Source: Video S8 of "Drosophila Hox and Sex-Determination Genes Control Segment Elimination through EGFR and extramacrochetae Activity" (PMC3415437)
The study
The authors film the abdominal epidermis of living Drosophila pupae to study how the seventh abdominal segment (A7) develops in males and females, and which genes control this. The epidermis contains large polytenic larval epidermal cells (LECs) and small diploid histoblasts, the precursors of the adult epidermis.

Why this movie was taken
It is the control for a movie of pupae expressing MbsN300, which lowers myosin II activity, in A7. Here a male pupa (His2A-RFP; MD761-Gal4 UAS-GFP) has no MbsN300. Red: nuclei (His2A-RFP). Green: GFP driven by MD761-Gal4, marking A7 and some more posterior cells. Posterior is at the top, where the genitalia lie. The paper warns that moving macrophages or hemocytes have a strong red signal and make histoblasts hard to see. Confocal maximum projections, single panel, 10 min between frames; stated as about 34–40 h after puparium formation (53 frames at 10 min would be nearer 8.7 h, so the exact span is unsure). No printed clock; scale not given.

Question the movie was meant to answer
How do the larval cells and histoblasts of the male A7 behave over this period when myosin II activity is not altered?

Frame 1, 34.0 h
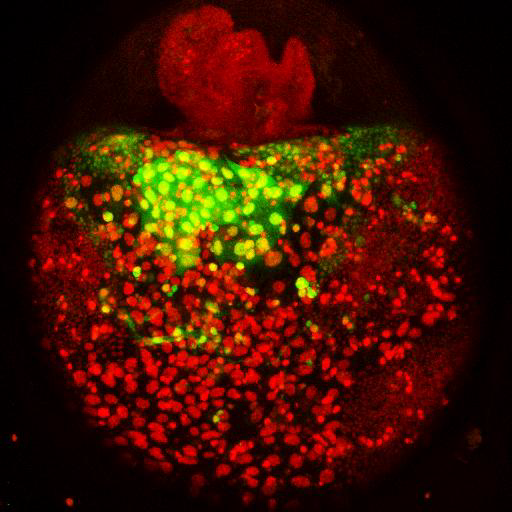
The dorsal epidermis of this male pupa is being rebuilt, and its A7 is still covered by a coherent sheet of larval epidermal cells. Elsewhere in the abdomen, histoblasts proliferate and spread while the polytenic LECs migrate, constrict apically with pulsed actomyosin, and then delaminate and die [PMC7132776]. A7 is a special case, since adult males lack a visible A7 segment, so its cells must somehow be removed or absorbed. With myosin II unaltered, this control should show the normal course, against which myosin inhibition in A7 can be judged.

MD761-driven GFP fills a dorsal patch just anterior to the genitalia, whose large, bright His2A-RFP nuclei identify its cells as LECs, so most of A7's larval tissue here has yet to be replaced. Smaller, crowded nuclei with weaker GFP, probably A7 histoblasts, already form a horseshoe around it, along most of the genital border and down both flanks. Replacement may have begun: rounded GFP-bearing clusters lie isolated anterior to the sheet, perhaps remnants of extruded LECs, some inside hemocytes, though one frame cannot show their origin. The many large RFP-only nuclei farther anterior are probably LECs of A6 and A5, with fine RFP-only histoblast fields at their sides; smaller bright nuclei scattered over both are probably hemocytes.

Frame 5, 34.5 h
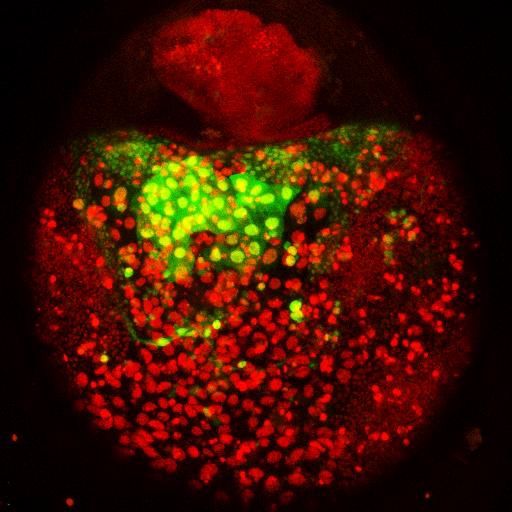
The A7 larval sheet is beginning to shrink from its posterior side while its core stays intact. Over half an hour the GFP-marked LECs draw away from the genital border, most of all at the midline, where a cleft opens, and the lateral tip pulls in slightly. The anterior margin does not retreat overall: its lobes shift a little anteriorly, and only the notch between them, already present at 34.0 h, deepens and holds nuclei with little or no GFP. The edge beside the tip sharpens into a smooth concave outline, which probably reflects actomyosin tension, although myosin is not imaged here.

Small, round GFP-bearing bodies gather along that lateral margin, and by 34.5 h a pair sits just outside it. They are smaller than LEC nuclei, so they are more likely LEC fragments carried by hemocytes than displaced whole cells. The older cluster farther anterior drifts away as a group, which also fits cargo inside phagocytes. Many small RFP-only nuclei reshuffle between frames, as motile hemocytes would.

Histoblasts have not visibly advanced into the sheet, and the lateral ends of their weakly GFP-positive field draw in slightly along the genital border. Meanwhile the genitalia change outline progressively, consistent with the terminalia rotation known in males at this stage [PMC4682055].

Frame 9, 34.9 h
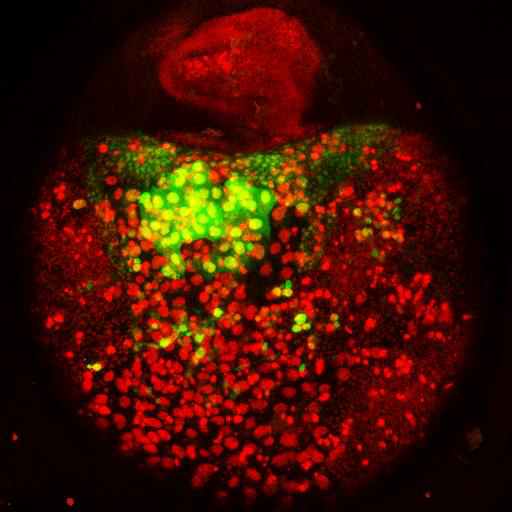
The A7 larval sheet is contracting at the flank as well as behind. Its lateral tip retracts steadily toward the midline, drawing the LEC nuclei closer together, while the GFP-marked cytoplasm brightens slightly between them. The sheet loses about a seventh of its area in under half an hour, and the number of LEC nuclei that can be told apart falls by roughly a tenth, so shrinking and bunching probably lead while some cells may already be leaving. Apical actomyosin constriction is the likely driver, and it is the step that MbsN300 should weaken; LECs in other segments also crawl toward the dorsal midline at this age while they constrict [PMC3314956], which could add to the movement.

Posterolateral to the retracting tip, the finely packed, weakly GFP-positive cells, probably histoblasts, now lie closer to the LECs. They may be spreading, or the contracting sheet may be pulling them in.

Debris handling continues: the pair of GFP-bearing bodies outside the sheet travels anteriorly, as hemocyte cargo would. Farther anterior, a thin GFP-bearing strand stays in one place. It looks fainter and more beaded at 34.9 h, but its path can still be followed, and its identity is unclear.

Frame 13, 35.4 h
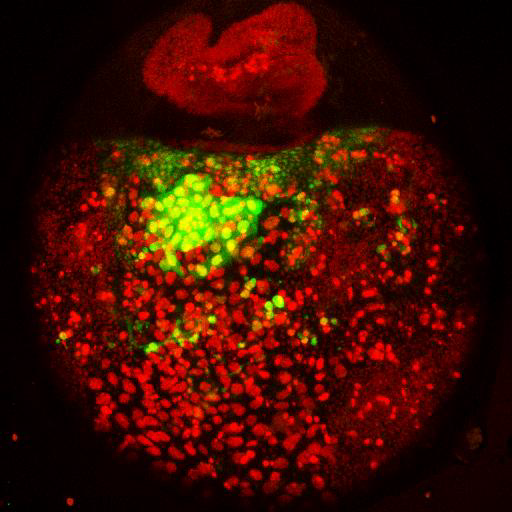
The A7 larval sheet keeps compacting, now from both sides. Its two lateral margins draw toward the midline and the posterior edge pulls away from the genitalia, so the sheet loses about a fifth of its area. The LEC nuclei pack more tightly in bright GFP-filled cytoplasm, but there are also fewer that can be told apart, by roughly a seventh. Cells are probably shrinking together by actomyosin contraction while a minority drop out, although overlap hides some nuclei.

Several large nuclei with little or no GFP beside the retracting tip keep their order and follow it medially. They behave as attached neighbours, probably A6 LECs, so not all RFP-only nuclei here are hemocytes. Beyond them, a finely packed, weakly GFP-positive patch shifts medially, and along the genital border the whole weakly GFP-positive field loses width from its lateral ends. A7 histoblast territory is therefore narrowing as the LECs contract.

The brightest GFP-bearing group moves medially and slightly posteriorly while its bodies rearrange but stay together, supporting phagocytic cargo. The anterior GFP-bearing strand brightens again along the same path and then shortens, so its fading was brief; a structure this fixed is unlikely to be a roaming cell. The genitalia continue to reshape.

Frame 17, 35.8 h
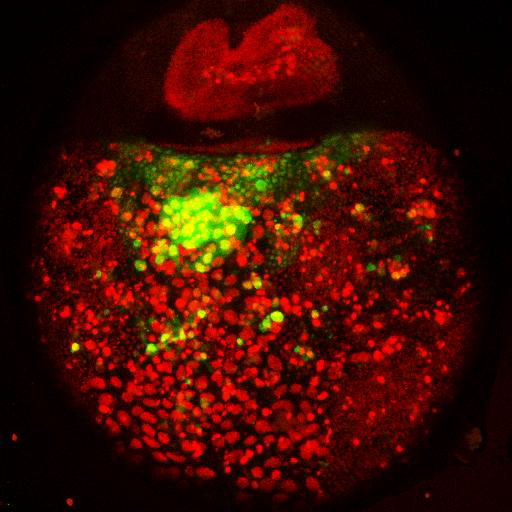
The A7 larval sheet is rounding up into a compact island, and cells at its anterior edge on the side away from the retracting tip are now coming loose. The tip blunts and the posterior edge pulls farther from the genitalia, while the LEC nuclei crowd until many overlap. The island loses about a third of its area in half an hour, and the nuclei that can be told apart fall by about a quarter. Contraction by actomyosin probably still leads, but cell loss seems to keep pace with it. At the loosening edge, GFP-bearing nuclei separate with little bright cytoplasm between them, and round GFP-bearing bodies lie just outside. This suggests that LEC extrusion or fragmentation has joined shrinkage, though nuclear overlap prevents a reliable count.

Posterior to the island, the finely packed, weakly GFP-positive cells, probably A7 histoblasts, occupy a band that is deeper from front to back, so they appear to be taking over ground the LECs give up. Beside the tip, a few GFP-negative LEC-like nuclei briefly line up along a dark gap and then move closer to the island, as neighbours under tension might.

The brightest GFP-bearing bodies keep rearranging as a group, consistent with phagocytic cargo.

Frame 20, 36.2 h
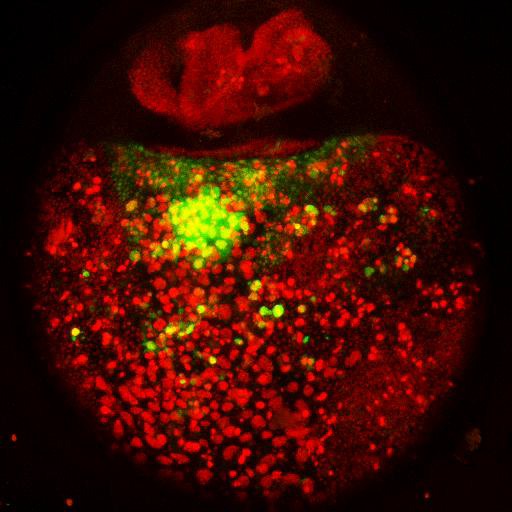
The A7 larval island keeps tightening, but more slowly, and its LECs now look heaped rather than spread as a sheet. Most of the inward movement comes from the flank opposite the former tip. The posterior edge has stopped retreating from the genitalia. LEC nuclei overlap in bright GFP-filled cytoplasm and look smaller and less regular, which may mean apical constriction is giving way to basal displacement, though a projection cannot show depth.

The loosened anterior LECs mostly stay beside the island, so my earlier suggestion of extrusion there is only weakly supported; one round GFP-bearing body dims nearby, as degraded cargo might. Small RFP-only bodies crowd the posterolateral margin and partly cover it, probably hemocytes.

Posteriorly, the weakly GFP-positive histoblasts form a more continuous band flanking the island. The brightest GFP-bearing pair separates and rearranges but stays together, and a new genital lobe comes into view, as rotation would bring.

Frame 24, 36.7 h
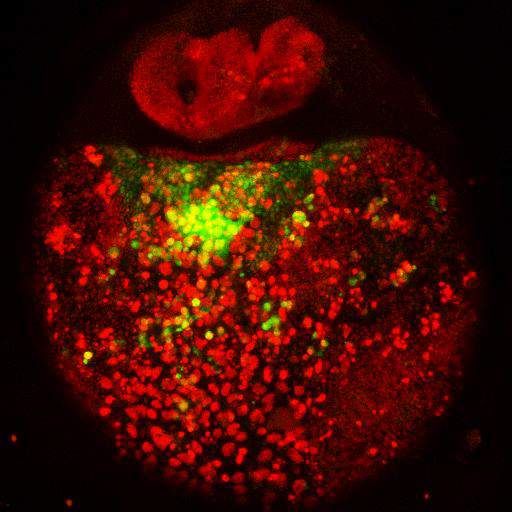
The A7 larval island is shrinking again, mostly along the anteroposterior axis. Its posterior edge resumes moving away from the genitalia after the pause I described, and its anterior rim pulls in on the loosened side. Fewer nuclei can be told apart in the bright GFP-filled core, so some LECs have probably gone basal or been extruded as the rest contract, although overlap in the projection could also hide them. From 36.3 h a round GFP-bearing body sits just posterior to the island, a possible shed LEC or fragment.

The weakly GFP-positive, small-nucleated histoblasts fill the vacated strip, keeping the epidermis continuous as larval cells leave. Whether they push in or are pulled by the contracting LECs is not resolved.

The brightest GFP-bearing pair farther anterior merges, dims and becomes irregular, as phagocytosed cargo under digestion would. The anterior strand again shows as a line and then breaks up, still in the same place, which fits a fixed larval structure better than a motile cell. The genital opening narrows to a pit, and the change of outline slows sharply, as it should when rotation nears its end, known from other work to come at 36–38 h [PMC4682055].

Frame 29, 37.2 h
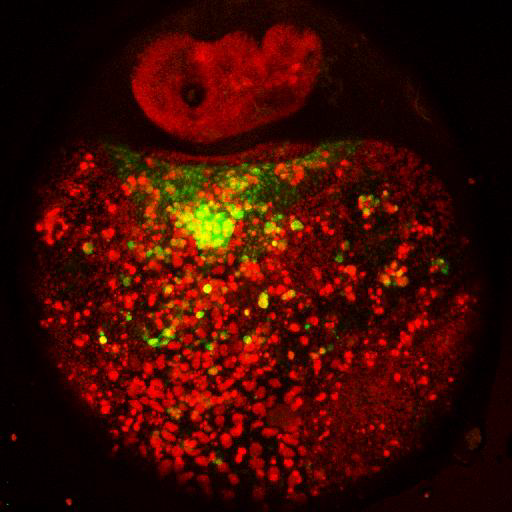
The remaining A7 larval cells keep condensing, across the body and along it by similar amounts. Both flanks of the LEC island draw in and its anterior rim pulls posteriorly, while its posterior edge barely moves. LECs in the core become small and rounded, with bright GFP cytoplasm; discrete lobes bulge at one posterolateral corner. That fits strongly constricted cells, perhaps starting to detach basally. On the opposite flank, nuclei keep only dim GFP, so LECs there may be going first, though no single extrusion can be followed.

Fine, weakly GFP-positive histoblasts have bordered the flanks from the start, but now press close against the island almost to its anterior end. Their field is also losing width: its outer edges slope inward from the genital border, and fine RFP-only tissue, probably A6, lies beside it. A7 histoblasts are thus filling in medially while A7 as a whole becomes narrower.

GFP-bearing bodies regroup beside this flank. Farther anterior, the dimming cluster fades away, while a compact bright body appears nearby from 36.9 h, perhaps different cargo. The GFP-bearing strand shows again where it was, but shorter. The genitalia now hardly change outline, so rotation seems to be over or nearly so.

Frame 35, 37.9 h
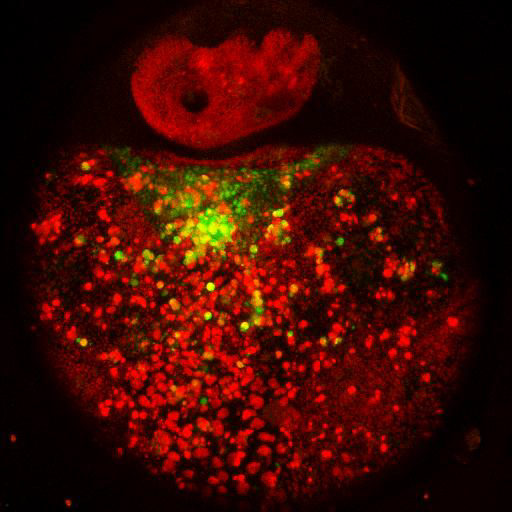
The A7 larval island now seems to be moving from tightening to loss of its cells. Its GFP-bright core loses about a quarter of its area, stays compact until about 37.8 h and then turns ragged at the edge, leaving a bright centre fringed by small nuclei with weaker GFP. The centre itself stays bright, so the tissue is losing cells from its rim rather than fading overall. Constricted LECs are probably sinking basally or being extruded, but no single LEC can be followed out.

A7 histoblasts, weakly GFP-positive, occupy a deeper zone between the island and the genitalia as the island's posterior edge recedes, while their field goes on narrowing from side to side. Beside them, fine RFP-only nuclei, probably A6 histoblasts, show more clearly on one flank, perhaps partly because hemocytes moved off.

GFP-bearing bodies stay clustered beside the opposite flank, and farther out one group moves medially and closes into a ring, as inclusions packed around a hemocyte's interior would. The anterior bright body splits into a changing chain. The strand shrinks to a short stub and is gone by 37.9 h without having moved away, so it was probably broken down in place. The genital pit widens, so its earlier narrowing was not a lasting closure.

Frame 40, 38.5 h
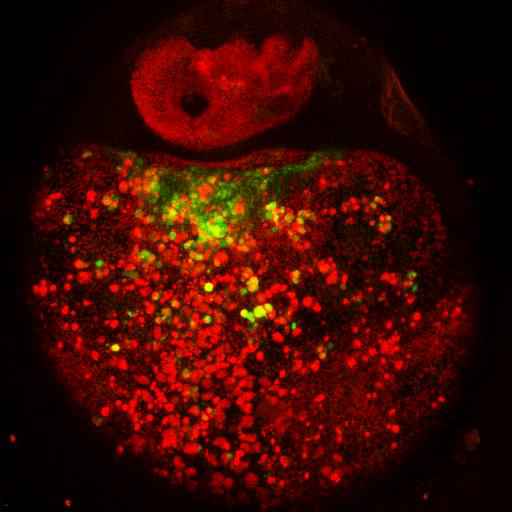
The A7 larval tissue is dwindling to a small remnant as histoblasts close in around it. The GFP-bright core loses more of its outline, gradually rather than in one step, leaving a few small lobes with little cytoplasm joining them. LECs are probably still constricting and dropping basally, though nuclear overlap hides individual exits. Large RFP-only nuclei crowd the core's anterior edge, and fine RFP-only nuclei, probably A6 histoblasts, lie close to one flank. Farther anterior, the large LEC nuclei of A6 and A5 now form a narrower column at the midline, with fine histoblast fields beside it, so replacement is advancing there too. The weakly GFP-positive A7 histoblasts cover the posterior side, and their field keeps narrowing, so A7 itself is losing ground and not only its larval cells. Whether its histoblasts contract, sink or are displaced by A6 cannot be told.

Hemocytes probably keep collecting debris: the ring-like group opens, moves medially and joins GFP-bearing bodies beside the island, while a more lateral cluster travels posteriorly. Farther anterior, the changing chain separates; a dim patch from it brightens from 38.3 h into compact bodies that meet a round one, as cargo being packed together or rising toward the surface would.

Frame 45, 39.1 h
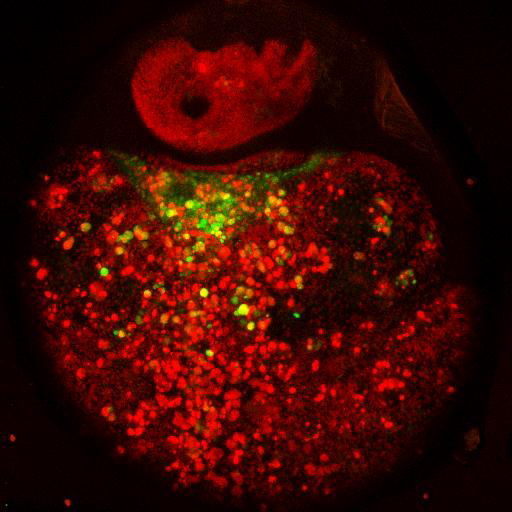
The last A7 larval cells now appear to be breaking up in place. Until about 38.7 h the remnant keeps one GFP-bright, continuous lump, which then breaks into many small, rounded GFP-bearing bodies, several with RFP, by 39.1 h. They are too small to be intact LECs, so LECs are probably dying and fragmenting as they leave the epithelium, with hemocytes perhaps already taking up pieces. Basal exit remains an inference, because the projection merges layers.

The narrowing A7 histoblast field now has a clear funnel shape: its weakly GFP-positive flank opposite the former tip sharpens into an oblique boundary running from the genital border toward the remnant, while a thin arm persists on the other side. RFP-only tissue lies outside both edges, so A6 now borders the genitalia where A7 did at the start. A7 contraction, A7 cell loss and A6 encroachment remain possible causes.

Farther anterior, the bright chain bunches and splits again while a single round body nearby barely moves, so debris is being carried by some cells and held by others. The genitalia change little.

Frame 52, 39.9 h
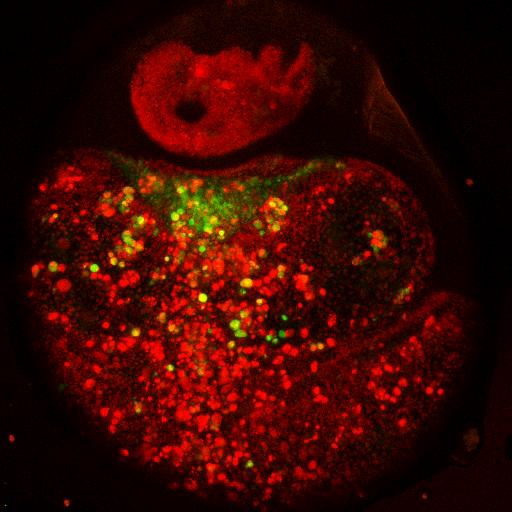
The male A7 is passing from a larval to a histoblast epidermis: the last LEC remnant is largely cleared where it lay. Its rounded GFP-bright bodies persist until about 39.5 h, then thin out. By 39.9 h mostly fine, weakly GFP-positive texture fills that place, as A7 histoblasts closing over it would. A few small bodies remain, so clearance is incomplete. With myosin II unaltered, A7 LECs thus contract together while their number falls, and the last of them break up.

Debris appears to be redistributed rather than simply fading. GFP- and RFP-bearing bodies gather on both sides of the field, forming a ring on the former tip's side and a chain on the other, probably as cargo in hemocytes, though their source cannot be traced. Farther anterior, the bright chain splits, small GFP-only bodies multiply beside it, and the solitary round body stays put. The large A6 and A5 larval nuclei are confined to a midline column, and a groove now sets off the segment on the former tip's side.

The A7 field remains a funnel, but its oblique boundary blurs under crowding bodies, so further narrowing is not clear. The genitalia barely change.

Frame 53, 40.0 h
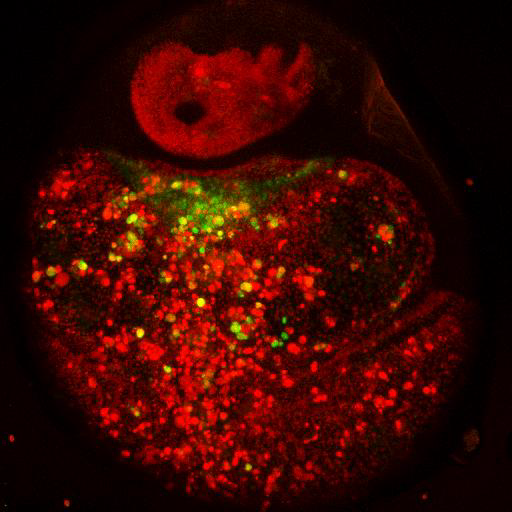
The A7 epidermis holds its shape over this last short interval, while the cells handling debris keep moving. The weakly GFP-positive histoblast field is still a funnel against the genital border, with its lateral arms in place. Small, round GFP-bearing bodies still cluster at its anterior end, so the last LEC debris has not been cleared.

The ring of GFP- and RFP-bearing bodies on the former tip's side comes apart. A bright group now lies more medially, against the A7 field, and a dimmer one remains behind. The chain on the other flank bunches into clumps, and many RFP-only bodies change neighbours. Movement this fast beside a nearly still epithelium fits motile hemocytes carrying cargo.

With myosin II unaltered, then, A7 has lost its coherent larval sheet by the end, and its field along the genital border is more than a third narrower than at the start. Many A7 histoblasts remain, so their removal may have begun but is not finished; a projection cannot show whether the missing ones invaginated.

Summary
The male A7 epidermis exchanges polytenic LECs for small histoblasts, and its whole territory shrinks as it does so. In other abdominal segments, LECs migrate, constrict apically with pulsed actomyosin, delaminate and die [PMC7132776]; a similar process probably acts here.

At 34.0 h, strongly GFP-positive LECs form a broad sheet in front of the genitalia, with a horseshoe of weakly GFP-positive cells, probably histoblasts, behind and beside it. The sheet first draws away from the genital border, then contracts from its flanks. Its bright area falls by about 40% by 35.4 h, 60% by 35.8 h and 80% by 37.2 h. Distinguishable LEC nuclei fall too, by nearly half at 35.8 h, so cells are probably leaving as the rest tighten, though overlap hides some. After about 37.8 h the island becomes ragged, by 38.5 h only a lobed remnant is left, and by 39.1 h this breaks into small bodies. Histoblasts fill the ground given up at the midline, but their field narrows from both sides throughout, to a funnel against the genital border. Moving GFP-bearing clusters are probably hemocyte cargo. Anteriorly, large RFP-only LEC nuclei retreat to a midline column.

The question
The movie answers this partly. It clearly shows that, with unaltered myosin II, male A7 LECs compact and nearly disappear as a coherent tissue within this period (34.0, 35.4, 36.7, 38.5 and 40.0 h). It also shows that A7's extent along the genital border falls by more than a third, most of it before about 36.3 h, while the body outline there changes much less. In the companion MbsN300 movie that extent hardly changes and a LEC mass remains at the end, which fits a need for myosin II in both losses, although one pupa of each is compared. Less securely, histoblasts replace the LECs at the midline: hemocytes obscure them, and pushing cannot be separated from being pulled. Individual extrusion or invagination is not resolved in projections, and the final loss of A7 is not shown.

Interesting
The island shrinks unevenly, with one lateral tip retracting early, while the genitalia change greatly until about 36.3 h and little after about 36.8 h. Genital rotation, known to be clockwise and to end at 36–38 h [PMC4682055], might drag on A7. Confidence is low, since tilt could contribute and contraction goes on after rotation stops. Reversing rotation through Myo1D, or laser-cutting the A7–genital border, would test it.

GFP-bearing clusters already lie far anterior at 34.0 h, before the sheet breaks up, and GFP-only bodies appear late. They may hold debris from earlier LEC deaths, anucleate fragments, or GFP made in motile cells themselves. I am confident of their presence but not of their origin. A hemocyte marker, photoconverted A7 LECs and a caspase reporter would distinguish these.

The A7 histoblast field narrows from 34.0 h on and has sloping sides by 37.2 h, long before the LECs are gone. I am confident of the narrowing; it could reflect histoblast invagination, A7 contraction or A6 encroachment. Separate A6 and A7 labels with a membrane marker, viewed in cross-section, would tell.

